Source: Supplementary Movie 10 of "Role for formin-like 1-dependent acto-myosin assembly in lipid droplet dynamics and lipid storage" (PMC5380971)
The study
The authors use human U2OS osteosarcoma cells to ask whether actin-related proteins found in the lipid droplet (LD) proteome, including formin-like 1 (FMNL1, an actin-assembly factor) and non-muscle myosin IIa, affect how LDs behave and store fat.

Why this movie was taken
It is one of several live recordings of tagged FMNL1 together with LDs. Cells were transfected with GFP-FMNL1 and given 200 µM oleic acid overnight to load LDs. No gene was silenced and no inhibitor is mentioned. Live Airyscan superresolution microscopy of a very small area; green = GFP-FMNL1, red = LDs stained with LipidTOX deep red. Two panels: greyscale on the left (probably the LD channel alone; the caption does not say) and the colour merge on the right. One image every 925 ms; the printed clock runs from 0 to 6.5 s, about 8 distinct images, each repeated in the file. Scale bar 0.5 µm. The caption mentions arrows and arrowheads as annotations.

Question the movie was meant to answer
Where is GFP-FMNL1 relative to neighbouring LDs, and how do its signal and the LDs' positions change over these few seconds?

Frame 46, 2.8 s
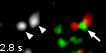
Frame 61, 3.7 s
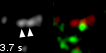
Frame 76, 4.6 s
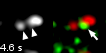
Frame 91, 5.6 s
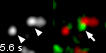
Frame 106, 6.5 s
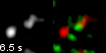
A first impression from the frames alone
A small FMNL1 spot lies on the leading side of the compact droplet just before its sudden jump, then on its trailing side. Seen: at 4.6 s a faint FMNL1 spot touches the compact droplet on the side away from the neighbour. After little net movement in 4.6 s, the droplet then jumps about 0.35 µm in that general direction. At 5.6 s a spot in nearly the same place touches the trailing side, so the droplet appears to have passed it. The droplet then slows. Inference: the spot could mark an actin anchor toward which the droplet was pulled and past which it went, so the separating force might act at the outer pole rather than in the gap, which holds little FMNL1 at 5.6 s. It could equally be a chance bystander. It is one event with a faint signal.

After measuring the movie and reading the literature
A droplet hops past a faint FMNL1 spot
Once, in one movie, a small fat droplet hopped a third of a micrometre past a faint spot of the actin-building protein FMNL1; the images do show this, but no second case was found, the other movies hold too few hops to test it, and nothing shows that the spot pulled the droplet.

First, what could not be tested. The pulling idea needs many jumps, an actin or myosin channel, and drug controls with FMNL1. This movie has one jump and no such channel, and the other fast FMNL1 movies add only four steps of at least 0.15 µm. Cause is therefore open.

What is seen: a compact lipid droplet in a U2OS cell makes small steps for 4.6 s (0.04-0.11 µm), hops 0.33 µm, then slows to 0.06 µm. Before the hop a faint, discrete GFP-FMNL1 spot lies 0.21 µm from its centre, 15 degrees off the coming direction. Afterwards a spot of like brightness (94, then 104 of 255), shifted by about 75 nm, lies on the trailing side. The printed panels show it too. That it is one spot across 0.925 s is inferred.

Does it mark a pull? Over nine large steps in Movies 8, 10, 11 and 12 a spot led once, this event, where 0.7 to 1.5 is expected by chance depending on the angle allowed; outside this movie it is 0 of 4 with 0.5 expected. FMNL1 puncta are dense: a random point has one near in 45% of cases, and fixed cells carry about three per droplet, about half away from contacts. A static spot on the path flips sides by itself. So a bystander is the simplest reading, about 70%.

Evidence against that reading must be stated. In Movie 11, the same cluster later, an outer spot within 0.32 µm precedes only 2 of 14 steps, and never as close as here. Close outer spots are thus uncommon on this droplet, and the single one coincides with the single jump in 21 steps, about a 1-in-21 coincidence judged afterwards. This keeps the anchor idea alive at about 10%.

The jump runs within 9 degrees of straight away from the neighbour, where a saturated FMNL1 focus sits, so the authors' gap-centred model also fits. But the pair parted at 2.8 s with the same focus and no jump. Microtubule transport is published for droplets elsewhere and untested here.

The paper prints the sequence in Supplementary Fig. 6a with arrows on the large focus; Figs 4 and 5 likewise treat sites between droplets. It does not discuss the outer spot. The nearest opened work beyond it is FMNL1-dependent actin on mitochondria. What remains new is one spot's position at one jump: real, but too little to carry a mechanism.

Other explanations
1. Outer-pole actin anchor pulls the droplet, about 10%. For: alignment within 15 degrees, near-constant spot, the rarity just described; FMNL1 promotes actin assembly on isolated droplets. Against: 1 of 9 large steps has a leading spot, no excess over chance; the droplet overshoots the spot, its centre ending about 0.2 µm beyond it, which a simple pull does not explain; no actin signal.
2. Release or push at the inner contact, the authors' model, about 15% as the specific cause of this jump (then the outer spot is also incidental). For: a saturated focus at the contact before separation; jump within 9 degrees of straight away from the neighbour. Against: the pair also separated at 2.8 s with that focus and no jump; the focus stays with the neighbour. Force not measured.
3. Optical or identity artefact (other plane, another droplet or another spot), about 5%. For: brightness fluctuates, single plane, 0.925 s gap. Against: droplet size and brightness are similar before and after; spot present in the printed figure.
Microtubule-motor transport is one possible cause inside the 70% reading: published for droplets in other cells, untested here.

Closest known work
Nearest: PMC5380971 (opened; source): FMNL1 patches on droplets at and away from contacts, and at dissociation sites. Left as new: only the position of one small outer spot before and after one jump.
PMC11076292 (opened, passages): FMNL1 promotes an actin wave on mitochondria; comet tails accompany motile mitochondria after nocodazole. Same formin, other organelle; force from actin tails, not a leading anchor.
PMC4446796 (opened, passages): droplets move on microtubules, nocodazole abolishes dispersion; no FMNL1.
PMC10582609 (opened, passages): droplets show occasional large jumps between confined periods in starved HeLa cells, attributed to microtubule transport; no actin.
PMC10346980 (opened, passages): pollen-tube droplets slowed by SMIFH2, latrunculin B, cytochalasin D; plant.
PMC10344779 (abstract opening only): LIPTER links droplets to MYH10-actin for transport.
No search returned a report of a formin spot leading a droplet jump; absence from these searches is weak evidence.

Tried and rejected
My first draft said outer spots adjoin the droplet in five Movie 11 frames without jumps, judged by eye. Measurement supports only 2 of 14, both farther out, so that claim is withdrawn. My first draft also used a lower large-step threshold in Movie 11 (0.12 µm), giving 1 leading of 9 outside this movie; at 0.15 µm Movie 11 has none, so it is now 0 of 4.
An annulus asymmetry measure missed the visible event (cosine -0.20, gap focus dominates), so its near-zero means are not used. In Movie 13 it gave FMNL1 trailing (mean cosine -0.25, 54 large steps; leading brighter in 11 of 54); unused because packed droplets at 2.59 s make links unreliable, though its sign is against a leading spot. The spot test there gave 0 leading of 255, expected 1.5, equally unreliable.
Small steps in Movie 10: 3 leading, 3 trailing of 9, 1.8 expected. Drug Movies 5 and 6 not opened: no FMNL1 by caption.

